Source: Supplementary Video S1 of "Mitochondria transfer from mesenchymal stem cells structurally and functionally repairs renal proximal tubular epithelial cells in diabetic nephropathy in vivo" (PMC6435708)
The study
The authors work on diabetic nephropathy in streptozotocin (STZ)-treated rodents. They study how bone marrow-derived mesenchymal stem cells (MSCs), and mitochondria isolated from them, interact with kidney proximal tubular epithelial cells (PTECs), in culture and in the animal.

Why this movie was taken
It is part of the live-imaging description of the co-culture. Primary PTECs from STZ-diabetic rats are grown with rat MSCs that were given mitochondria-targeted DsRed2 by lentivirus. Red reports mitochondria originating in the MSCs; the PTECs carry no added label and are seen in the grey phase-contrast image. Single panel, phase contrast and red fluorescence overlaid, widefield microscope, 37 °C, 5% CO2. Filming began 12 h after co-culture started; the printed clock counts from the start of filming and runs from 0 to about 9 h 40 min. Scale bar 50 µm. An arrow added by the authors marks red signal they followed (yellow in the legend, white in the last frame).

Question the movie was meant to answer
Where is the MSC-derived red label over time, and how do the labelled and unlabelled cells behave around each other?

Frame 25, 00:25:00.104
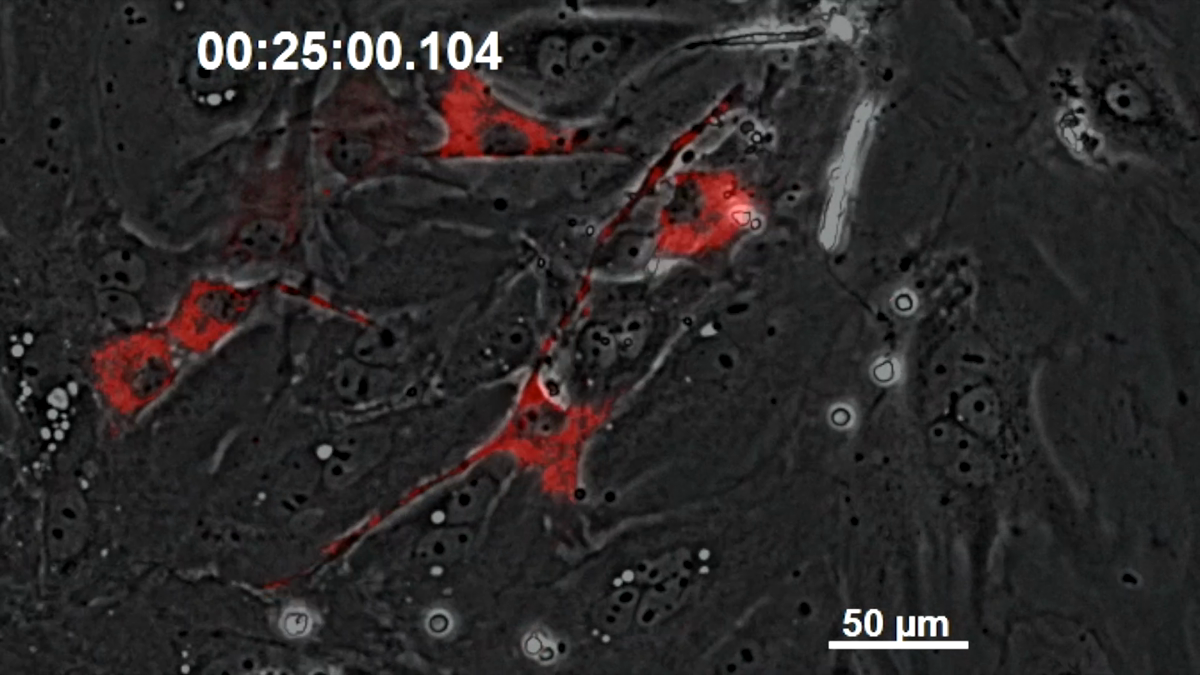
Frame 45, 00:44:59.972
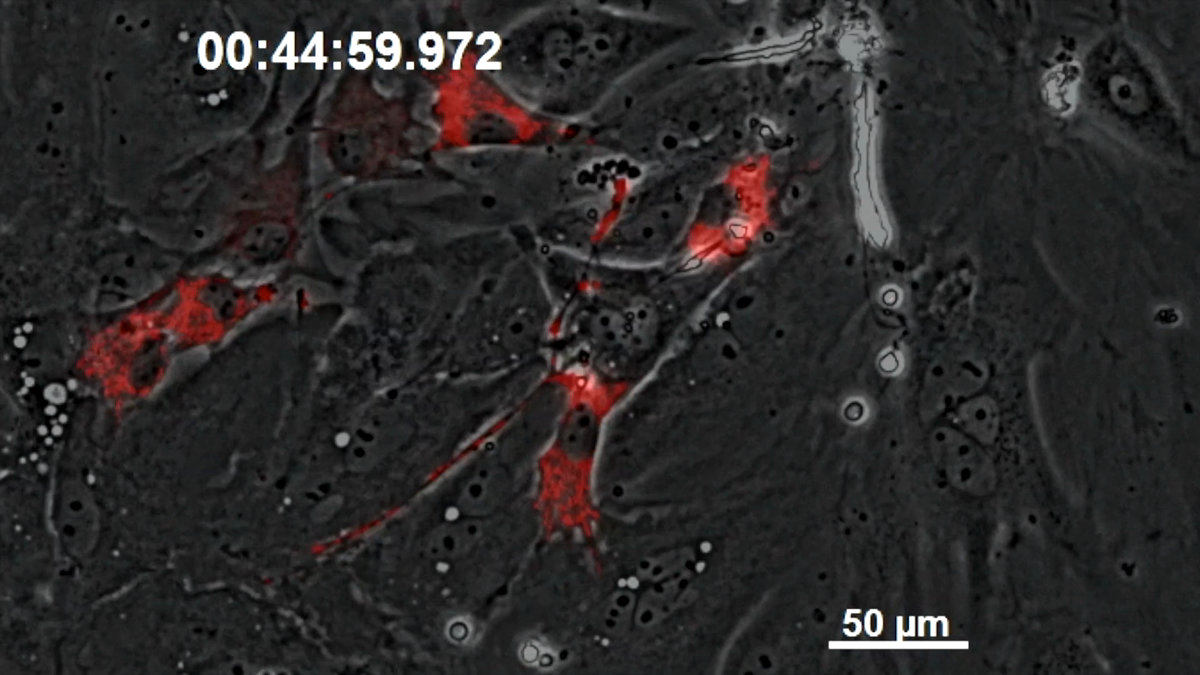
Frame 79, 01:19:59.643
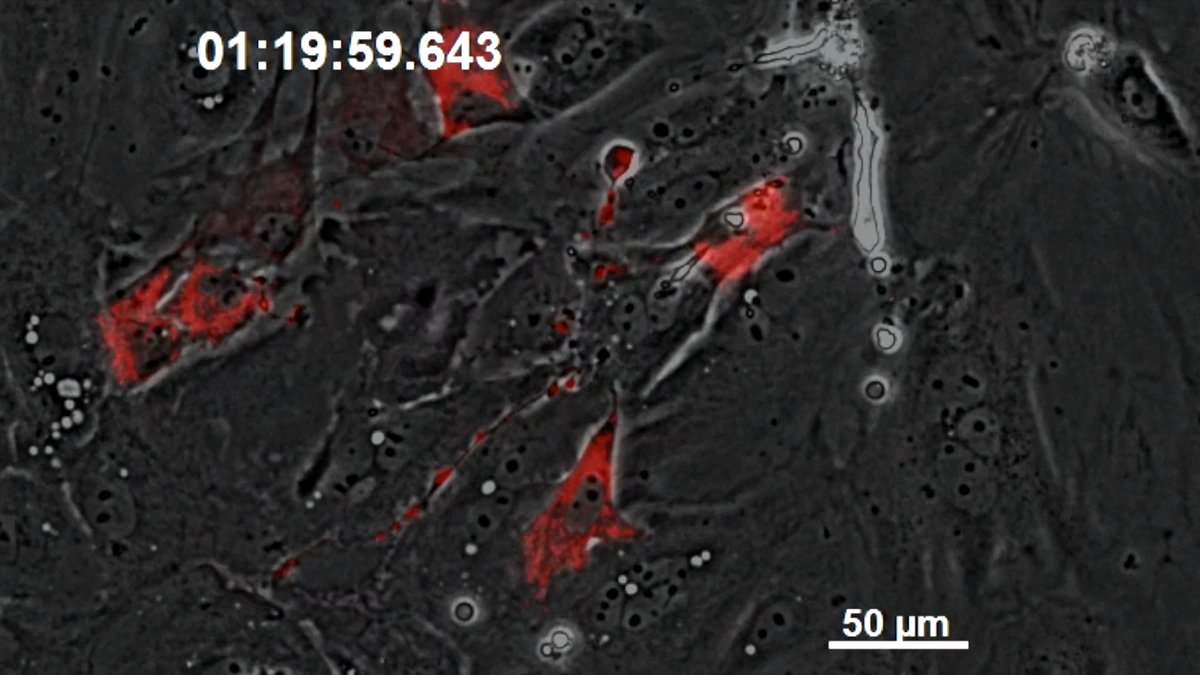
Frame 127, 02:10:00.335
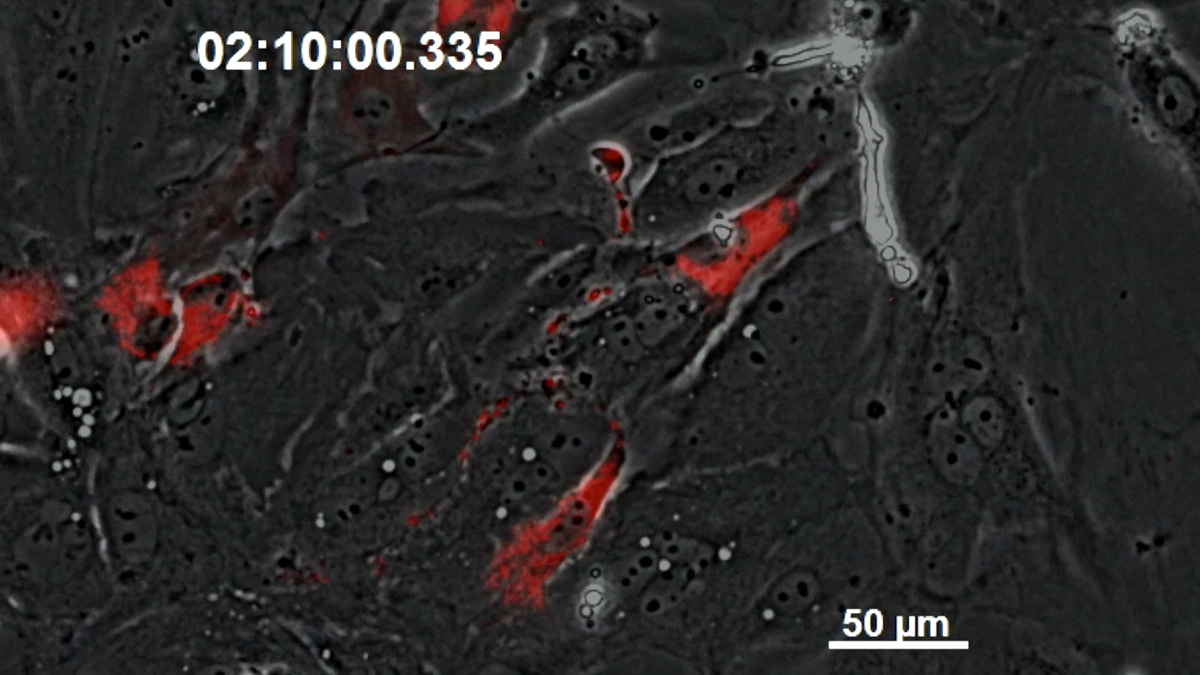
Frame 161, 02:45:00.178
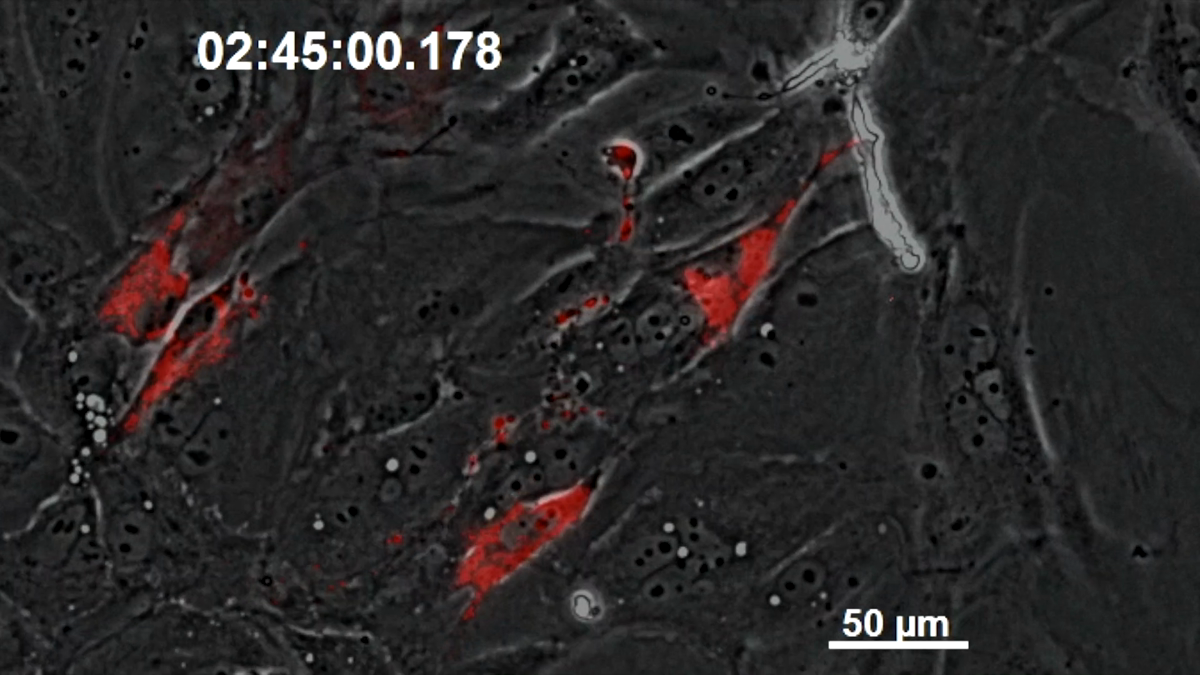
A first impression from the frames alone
Label reaches a neighbour from a torn, abandoned MSC process, with no visible nanotube feeding it. Seen: the MSC's long process recoils, its body migrates off, and the stranded DsRed2-filled tube beads and breaks by about frame 161. A rod from this wreckage, the one the authors later arrow, sits at a cell junction around frame 305 and is beside an unlabelled nucleus by frame 357, about 2.5-3.5 h after visible connection to the MSC was lost. Established: migrating cells can leave retraction fibres and membrane fragments behind, and MSC mitochondrial transfer is often attributed to nanotubes or vesicles. Inference: donor migration and rear tearing may be the limiting step, with the neighbour scavenging debris. Widefield cannot prove that the rod is inside the neighbour.

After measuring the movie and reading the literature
Torn-off stem cell arm feeds a neighbour
A migrating stem cell tore away from its own long arm, and one stranded mitochondria-labelled piece of that arm moved about five hours later to lie beside the nucleus of an unlabelled neighbour.

What cannot be tested here comes first. The films have no depth, membrane label or uptake block, so whether the fragment is inside the neighbour, how it got there, and whether tearing limits transfer are open.

What is seen is one event followed from start to end. At the start one MSC holds a long, mitochondria-filled process that runs past a second MSC. Between 30 and 35 min the far end lets go and recoils. By 50-55 min the MSC body, moving the other way, has parted from the near end. The stranded process breaks into some 13-22 red pieces. One is the rod that the authors arrow.

The first reader is right in outline but late in timing: visible connection ends near 0:55, so the rod is detached for about five hours, while its parent moves more than 100 µm away. At 5:50-6:00 it leaves a junction between unlabelled cells in steps of 3-7 µm per five minutes and stops beside a neighbour's nucleus. It stays there and loses 85-90% of its signal by 9:30.

Several measurements speak against a simple story. Only one of three tracked fragments faded; a sibling lost about a fifth and another none. The remnant in S2 did not fade. Other debris vanished before any tracked entry. The rod brightened for a while around 4:15-4:30, perhaps by merging with nearby pieces. The second MSC stayed 17-29 µm from it until 5 h and sent a red tongue towards it, though it was beyond 50 µm at the crossing. The rod may also have been held by another unlabelled cell first.

A second torn process appears in S2, the only other MSC film. It is cut off by about frame 219, beads, and ends in a vesicle cluster beside an unlabelled nucleus. It is probably the same field later, so independence is doubtful. Intact processes were not counted, so no frequency can be given. In S3, with isolated mitochondria and no MSCs, label still reaches unlabelled cells.

The paper shows this rod in Fig. 2a, but only from 4 h, after the tear, and says that the mechanism was not established. Uptake of MSC migration debris is known for leukemic cells, without mitochondria, and uptake of isolated mitochondria-bearing migrasomes is known in endothelial cells. What remains new is one traced case of a torn, mitochondria-labelled MSC process reaching a neighbour: a caution that pictured transfer may be scavenging, not a rule.

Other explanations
1. Thin nanotube from the parent MSC, below resolution (about 0.08). For: phase contrast here can miss thin tubes. Against: body 57-110 µm away and moving for 5 h; no lasting rise in rod brightness.

2. Hand-off or contribution from the UPPER MSC (about 0.12). For: 17-29 µm away until 5:00; red tongue and specks towards the rod at 4:50-5:10; transient rod brightening at 4:15-4:30. Against: the rod was a tracked piece of the stalk since about 1:00, and this MSC was 51-54 µm away at the crossing.

3. Rod lies over or under the neighbour, never inside (about 0.2). For: no z-stack. Against: it follows the nucleus for 3.5 h and splits.

4. Transfer between two unlabelled cells (about 0.25, not exclusive): from 3:30 to 5:45 the debris moves with the upper unlabelled cell and may already have been in or under it, so the crossing could be a second hand-off.

5. Migrasomes (about 0.1). For: debris left behind a migrating cell. Against: a thick cytoplasm-filled process breaks up; no marker.

6. Dying, apoptotic-like fragment as what is taken up (about 0.3 as a contributor): the upper end rounds into a bright-edged ball at 0:55 and breaks into ring-shaped bodies at 3:15-3:45, while the parent body stays alive.

7. For the fade: dispersal into the recipient's network, or local defocus, instead of digestion (together about 0.6). No test separates them.

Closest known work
Nearest opened: PMC9926842 (opened by keyword). Human bone-marrow MSCs leave retraction fibres and migrasomes that detach and are taken up by migrating leukemic cells in time-lapse. Same: MSC debris left by migration is scavenged. Differs: mitochondria were absent from those migrasomes; recipients were leukemic cells. Left as new: a mitochondria-labelled fragment of a torn MSC process followed from intact process to an epithelial-culture neighbour (n = 1).

PMC6435708 (source, opened): same rod and transfer, no tearing, no mechanism.

PMC12226421 (opened by keyword): isolated endothelial migrasomes carrying mitochondria are internalised by endothelial cells. Differs: purified vesicles, no tracking from donor.

PMC11127344 (review, opened by keyword): lists nanotubes, gap junctions, vesicles, fusion, extrusion and migrasome-mediated mitocytosis; no torn whole process in the passages read.

PMC4942965 (opened by keyword): lung MSCs donate mitochondria to epithelial cells along connected tubes, some in endosomes and microvesicles.

PMC4598952 (abstract only): MSC microvesicles with depolarised mitochondria engulfed by macrophages. PMC7404190 (search listing only): review of entry of free mitochondria.

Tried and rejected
Bleaching or display scaling as cause of the rod's fade: rejected, MSC bodies hold and two siblings mostly hold. Fade by splitting alone: rejected by the 45-px disc sum. Local focus not settled: the sharpness jump at 8:35 in a check comes with the authors' arrow entering the window. Spliced frames: only repeats of each 5-min image. Red-threshold test for connection to the parent was inconclusive because components merge and split; parting time is read from enlarged images. Sibling and ball tracks contain dips and a merging jump (sibling at about 3:15), so only 6:00-9:30 is compared. S2-S1 registration: correlation about 0.5 at the same shift for many times, not used; the S2 scale bar was not detected, and the S2 gaps printed in a check used the S1 scale, so they are too large (by about 15% judging from the bar). Reader's disconnection at frame 161: rejected. 'Debris stable until entry' as a general rule: withdrawn.

